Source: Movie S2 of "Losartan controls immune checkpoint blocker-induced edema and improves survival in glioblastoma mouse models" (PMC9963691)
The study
The authors use mouse models of glioblastoma to test how losartan, an angiotensin receptor blocker used against high blood pressure, affects the tumor, its blood vessels and its response to immune checkpoint blockers.

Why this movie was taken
It follows perfused vessels in a living, anaesthetised mouse with a GL261 tumor, treated with losartan (daily injections, 60 mg/kg). Its companion, Movie S1, shows a PBS-treated control. Imaging is label-free Doppler optical coherence tomography (angiography) through a round transparent cranial window, 8 mm across (stated for Movie S1). Single grayscale panel; perfused vessels appear as dark lines, though the paper gives no key for the gray levels. Images from different days were coregistered. 15 frames, labelled Day 1 to Day 20; intervals may not be equal. Day 1 is the start of treatment, with a tumor about 1 mm across (stated for Movie S1). The tumor is in the upper left quadrant in Movie S1; its position is not stated for this movie. No scale bar.

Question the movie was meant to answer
What do the shape and perfusion of the vessels look like over time in a tumor-bearing brain under losartan?

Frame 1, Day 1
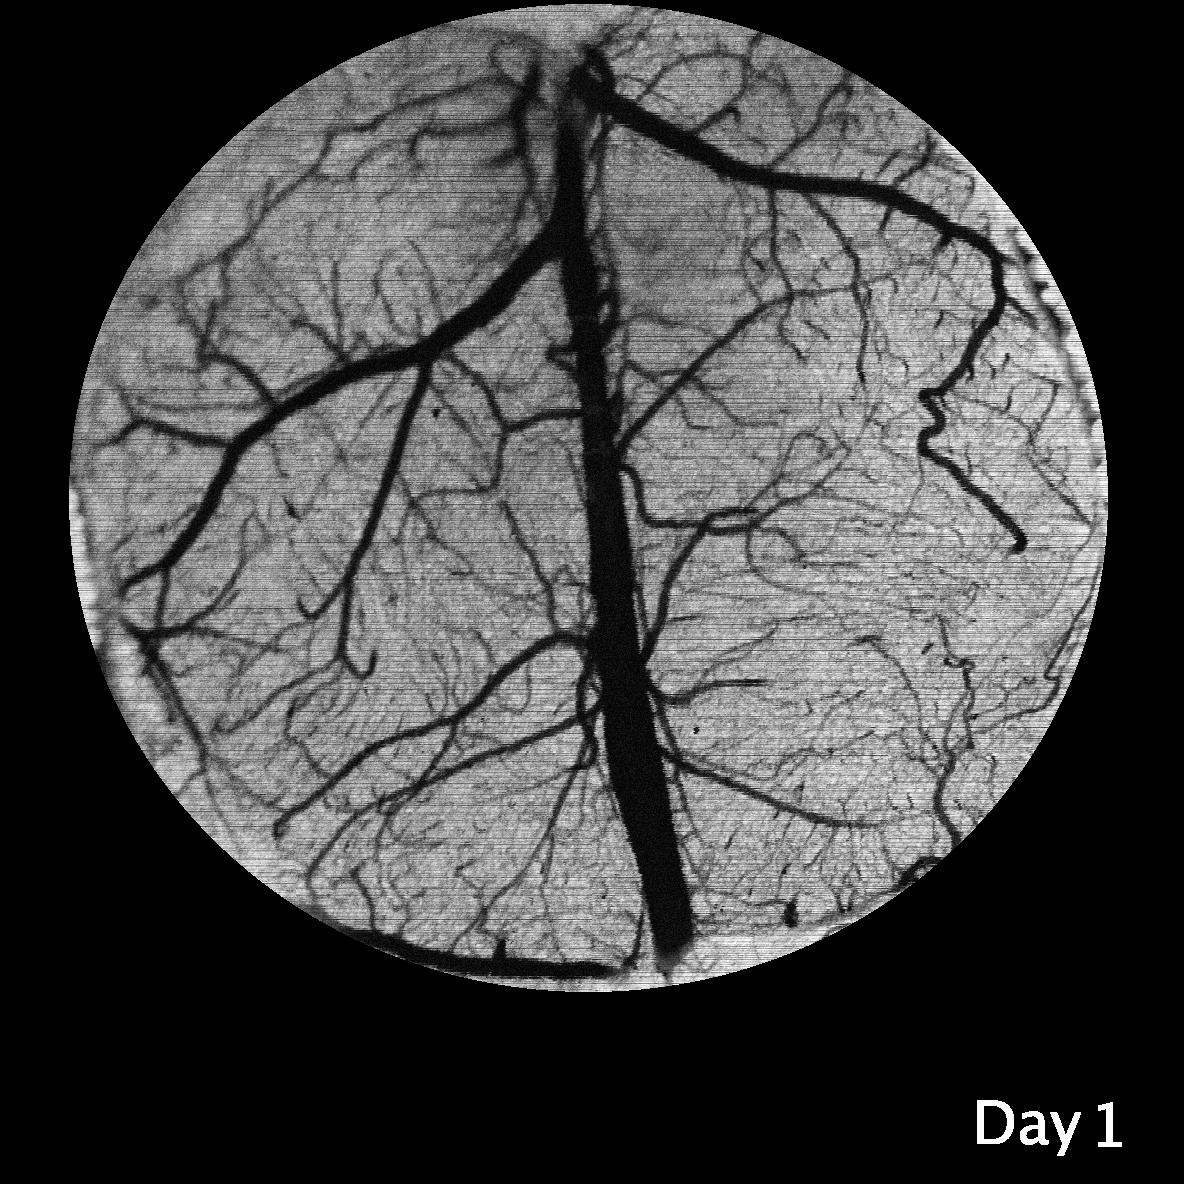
The cortex of a living mouse is supplied by pial arteries that send branches down into a capillary bed, while surface veins collect the blood and empty into the superior sagittal sinus. Moving red cells generate the Doppler OCT contrast, so each dark line is a vessel carrying flow, and a stalled vessel could vanish without being destroyed.

At the start of treatment this drainage tree looks orderly. The sinus runs along the midline and widens toward one end, probably the caudal one, as expected if it gathers tributaries along its length. Large veins taper smoothly into it from both hemispheres, and finer perfused branches fill much of the cortex between them. One lateral vein makes a tight kink, but a single bend could be normal anatomy.

The GL261 tumor, about 1 mm across if it matches the control, does not stand out as a chaotic vascular patch. Fine vessels are sparser in places beside the narrower part of the sinus, though depth or focus could explain that.

In other tumors, growing tissue compresses and displaces vessels and induces dilated, twisted ones. Losartan blocks the angiotensin II type 1 receptor and can reduce matrix production and compression elsewhere; the coming days test whether vessel shape and flow hold up here.

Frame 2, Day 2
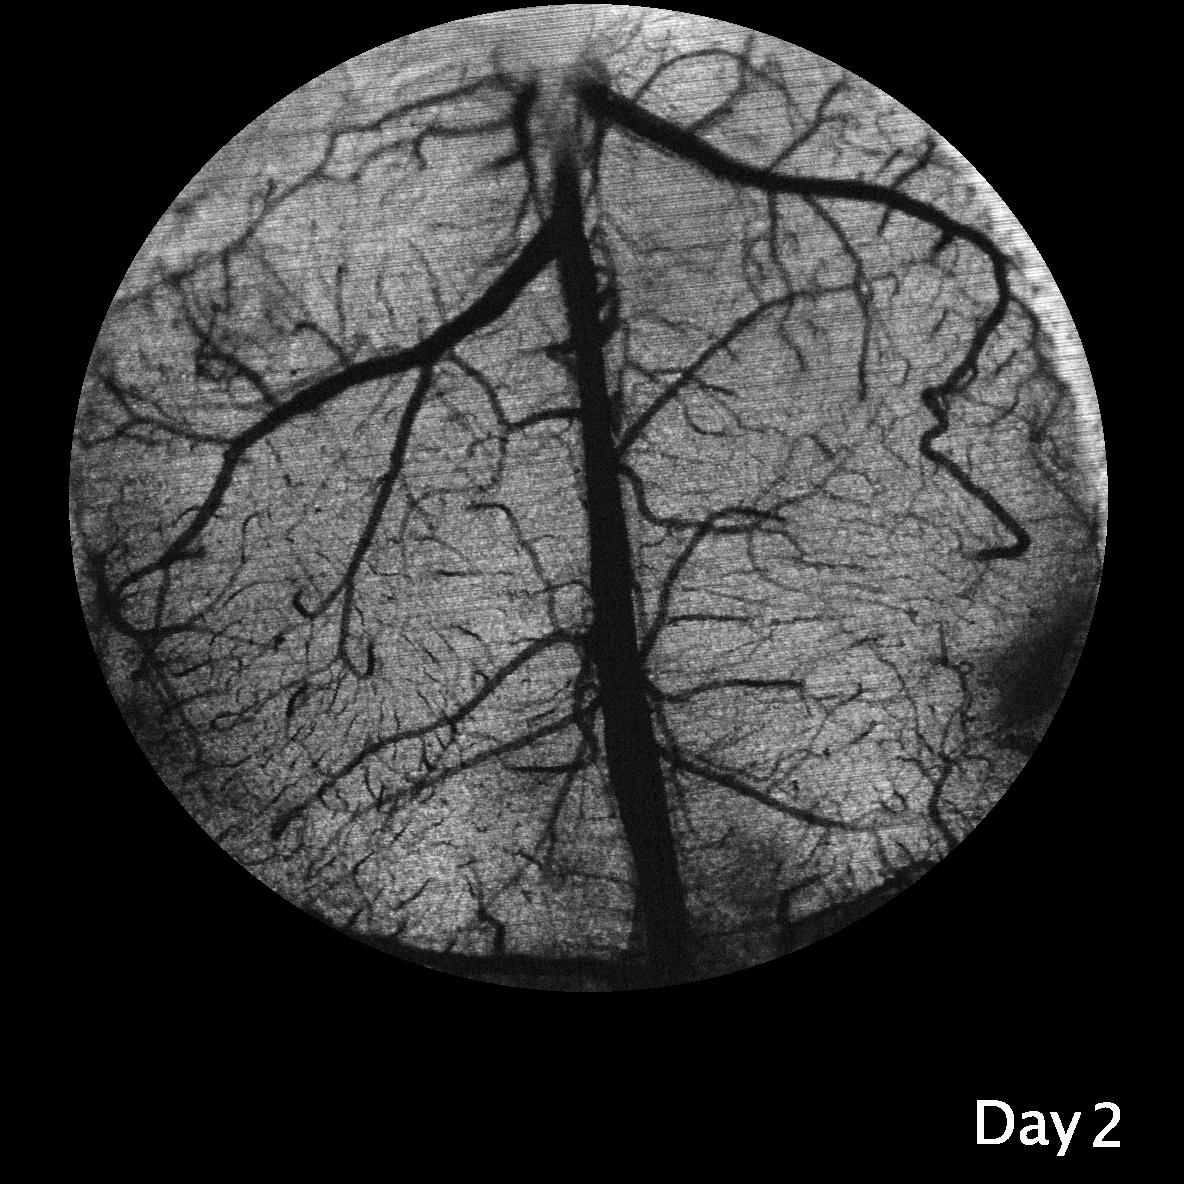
The large drainage vessels keep their course and calibre after one day of losartan. The midline sinus and the big veins from both hemispheres overlie their Day 1 positions, and the lateral vein keeps its kink, so the tumor has not visibly displaced or collapsed them. The transverse sinus is now visible on both sides of the wide end of the midline sinus, which strengthens its reading as caudal.

Finer vessels differ more. Side branches beside the caudal half of the sinus carry detectable flow farther out, while some faint Day 1 vessels have faded and short segments stand out in the opposite caudal cortex. Capillary flow can shift within hours, but a slightly different imaging depth would do the same, as the changed background suggests; one day is short for new vessels of this length.

A small convoluted cluster beside the large vein in the rostral cortex, hinted at on Day 1, is now clearer. It could be early tumor vasculature, if the tumor lies as in the control.

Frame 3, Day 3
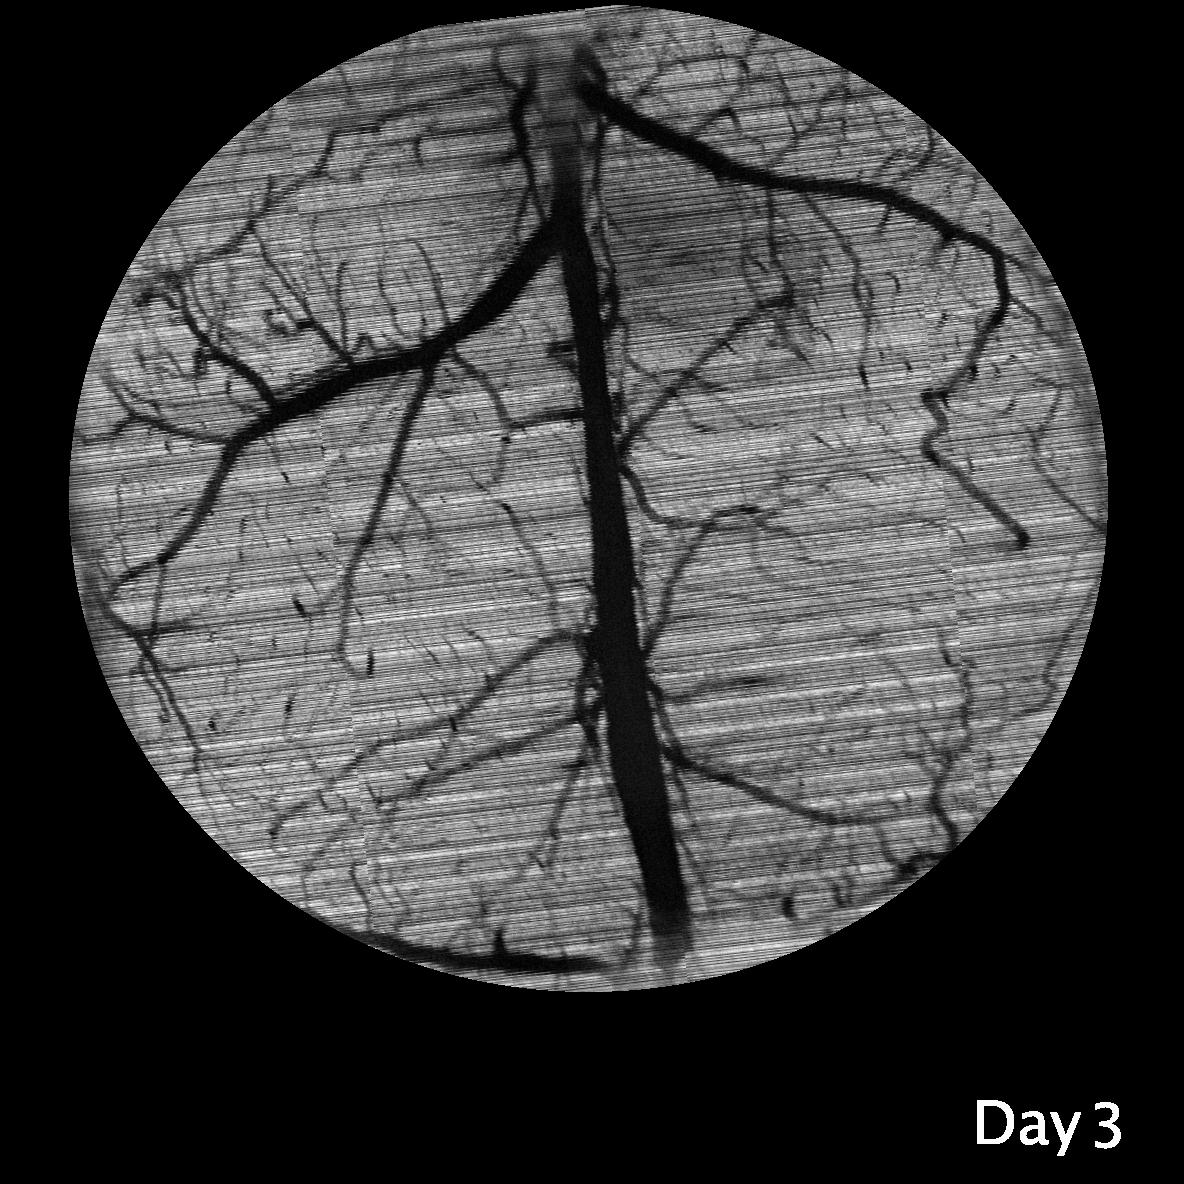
The trunk veins still drain the cortex along unchanged routes on the third day of losartan. The midline sinus and its main tributaries keep their course, so any tumor growth has not visibly displaced or squeezed them. Only the rostral tip of the sinus has paled since Day 1, probably through depth or focus, because the veins entering beside it stay dark.

The clearest local change is in the rostral cortex around the convoluted cluster. Its lateral tributary to the large vein is darker and continuous, and small curled tufts now hang from this tributary and from the next branch toward the midline. The fine, roughly parallel branches between there and the midline were already faintly present on Day 1 and now stand out. These vessels gained contrast while most fine vessels lost it, so local flow has probably risen, through recruitment of existing vessels or early tumor-driven dilation and sprouting. A shallower focus could also favour them, and the tumor's position remains unconfirmed.

Across the caudal cortex, strong stripes, probably from breathing or other motion, mask weak capillary flow, so its absence is not evidence of capillary loss. The diffuse dark patch beside the rostral sinus, in the opposite hemisphere, has no clear vessel pattern and cannot yet be called a lesion.

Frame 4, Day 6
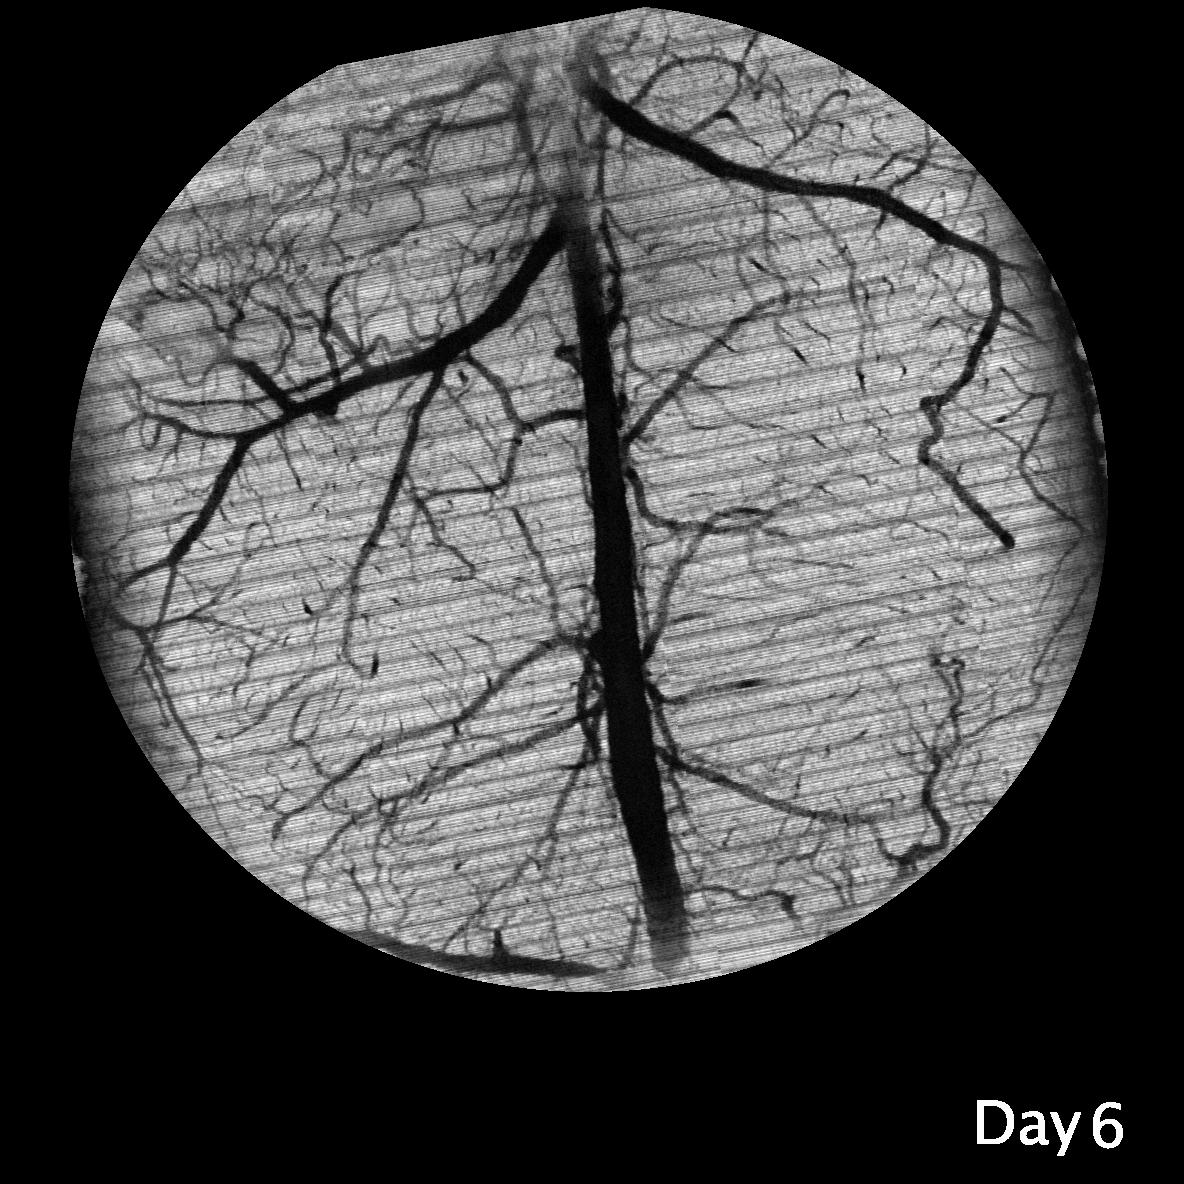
The rostral cortex beside the large vein is acquiring a tumor-like vascular bed. Over three days, the small convoluted cluster has become a wide tangle of fine, twisting perfused vessels, which makes the tumor's position here likely. The Day 3 lateral tributary survives as a short, thick stump whose far end fades out under the tangle; its upstream part may have sunk below newer vessels, or lost flow. Angiogenic sprouting, probably VEGF-driven, and remodelling of existing vessels could both contribute.

Two changes in the large vein itself appear in this interval. A short, blunt bud now projects from its caudal side, opposite the tangle, where no branch was visible on Day 3. The vein has also bowed caudally along the stretch between the tangle and the sinus, by up to about half its width, while the caudal cortex and the sinus there hold still. This fits early pushing by growing tissue.

A looping branch between this vein and the sinus has regained signal. In the opposite hemisphere, the trunk vein and its kink hold, and the dark patch has gone, so it was not a lasting lesion. Losartan has not prevented local vascular disorder, but without the control its effect cannot be judged.

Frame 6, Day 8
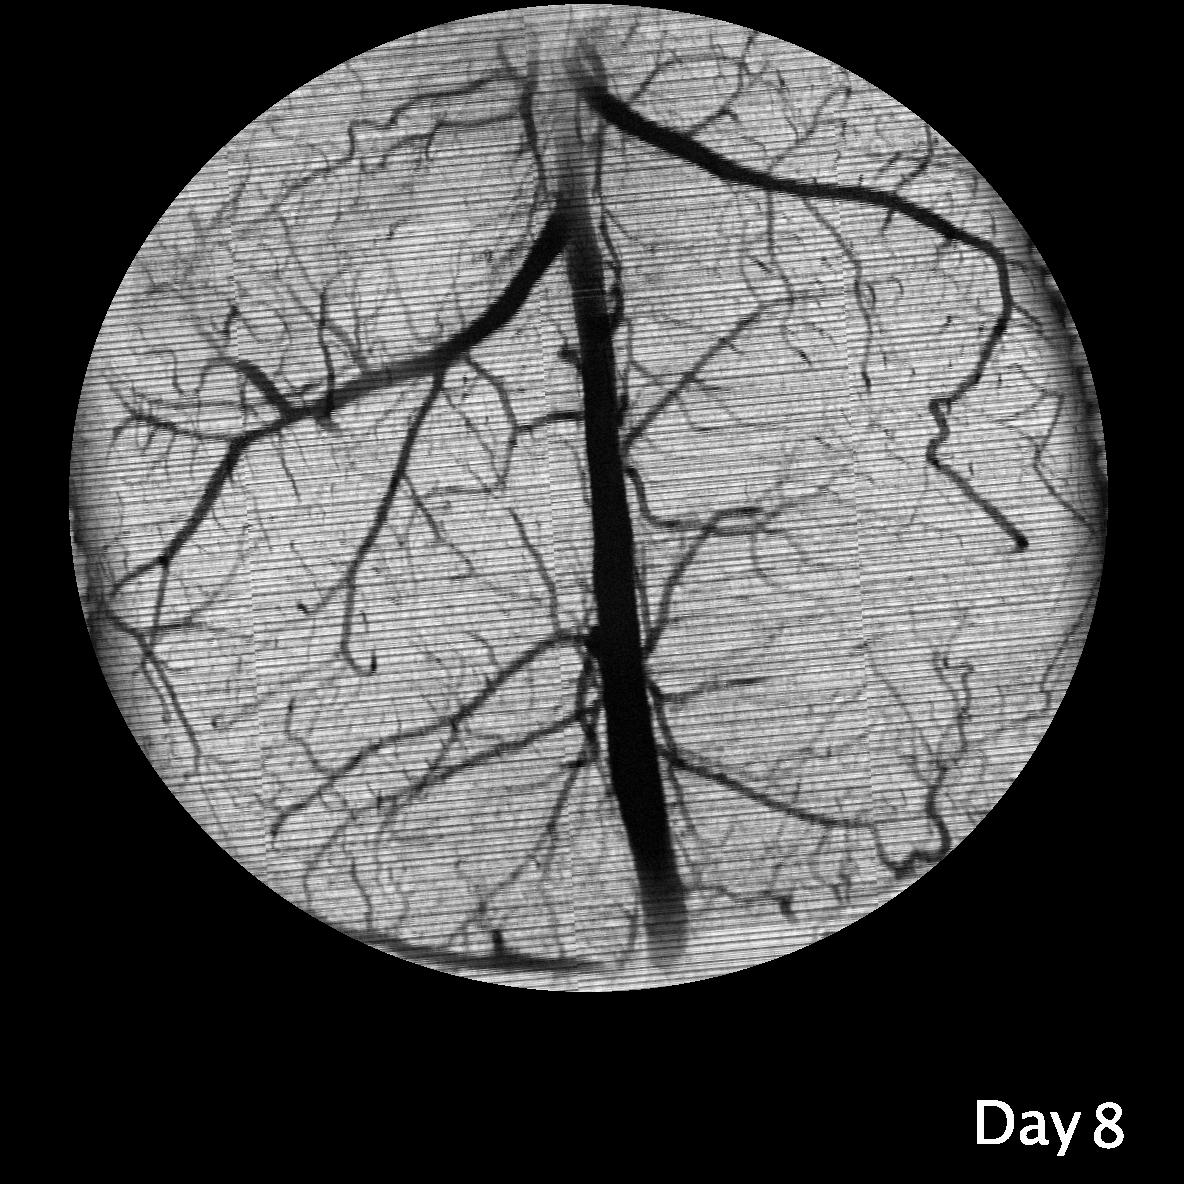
The tumor-like bed keeps its venous outlets through Day 8, but how much of its fine network still carries flow is now uncertain. The tangle remained dense on Day 7, so the disorder seen on Day 6 was not a one-day imaging effect. By Day 8 its twisting vessels have largely faded, while the thick stump and several larger branches still reach the vein. Capillary segments fade in both hemispheres too, amid strong motion stripes, so lost sensitivity to slow flow is more likely than vessel regression or pruning by losartan.

The large vein is paler where these branches join, although it stays continuous and holds its position. Slower flow there is possible, as is a change in its depth or angle to the beam. Either way, the slight displacement noted on Day 6 has not visibly progressed, and the main drainage routes elsewhere remain open.

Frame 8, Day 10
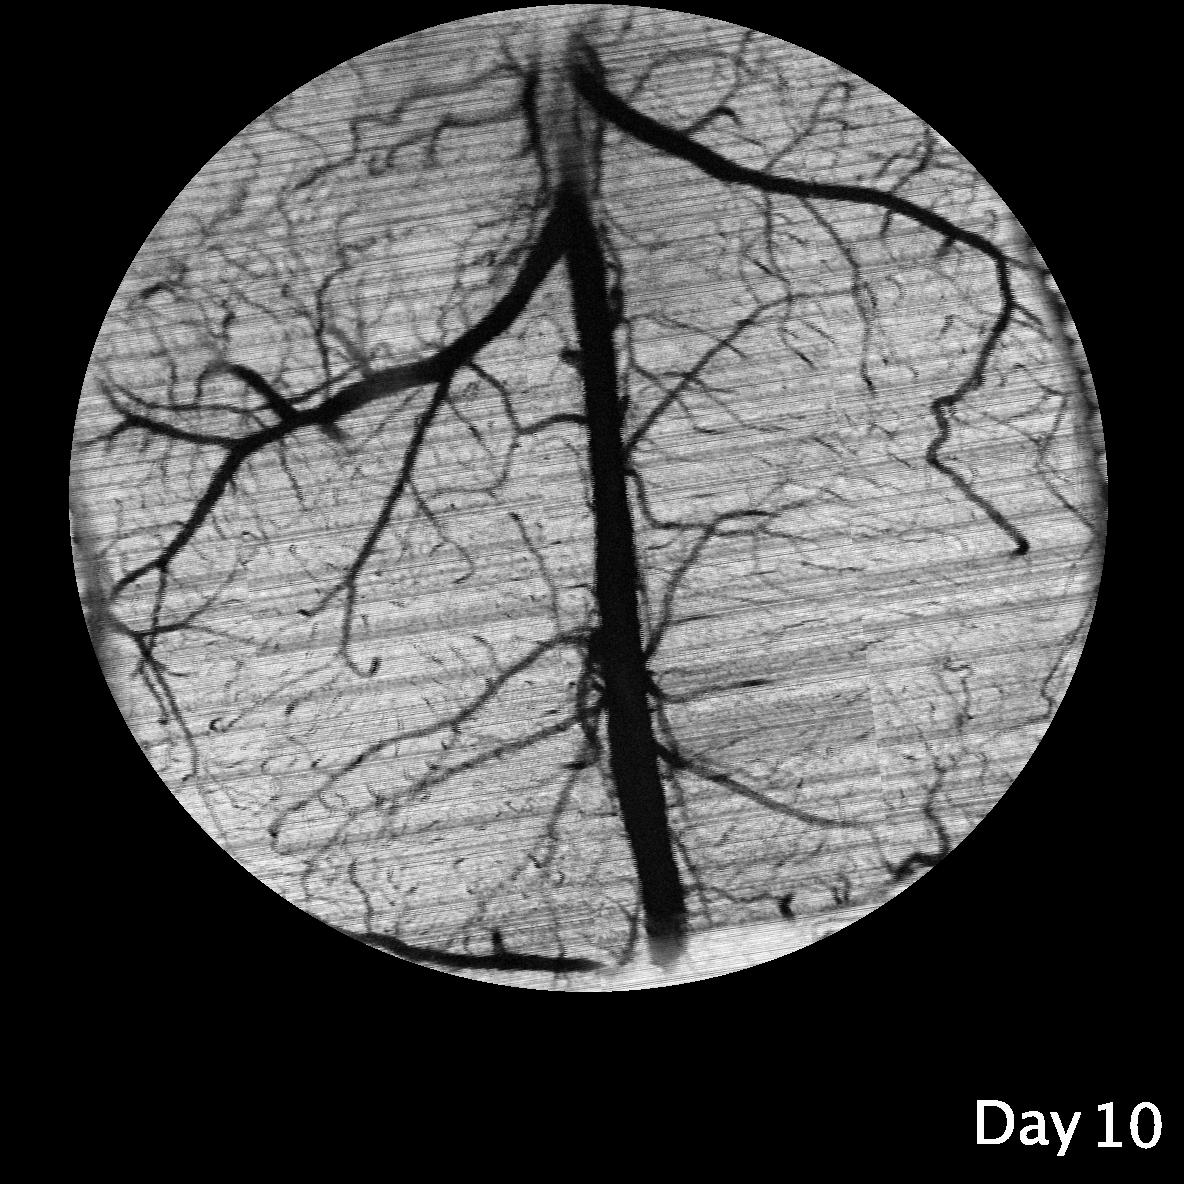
The tumor-like bed still carries blood, and its outflow looks better than on Day 8. The convoluted fine vessels of the rostral cortex are detectable again on Day 9 and persist on Day 10, supporting the view that their fading was lost sensitivity or briefly slow flow, not pruning. Capillary segments across both hemispheres also returned on Day 9, then partly dimmed under motion stripes, so this fluctuation is probably not specific to the tumor or losartan.

The large vein is continuous and mostly dark again beside the tangle, so its Day 8 paling was not lasting obstruction. The rostral stump remains strong, and the lateral tributary next to it looks darker. The blunt bud on the vein's caudal side has lengthened into a short branch, its tip fading toward the neighbouring tributary; it could be a small vein opening to take more blood, or one coming into view.

The vein has moved slightly farther caudally since Day 8, by about a third of its width near the neighbouring tributary's mouth, while the opposite trunk vein stays put. Tumor growth is therefore probably still pushing it, yet drainage is preserved. That would fit low compression under losartan, but cannot show that the drug caused it.

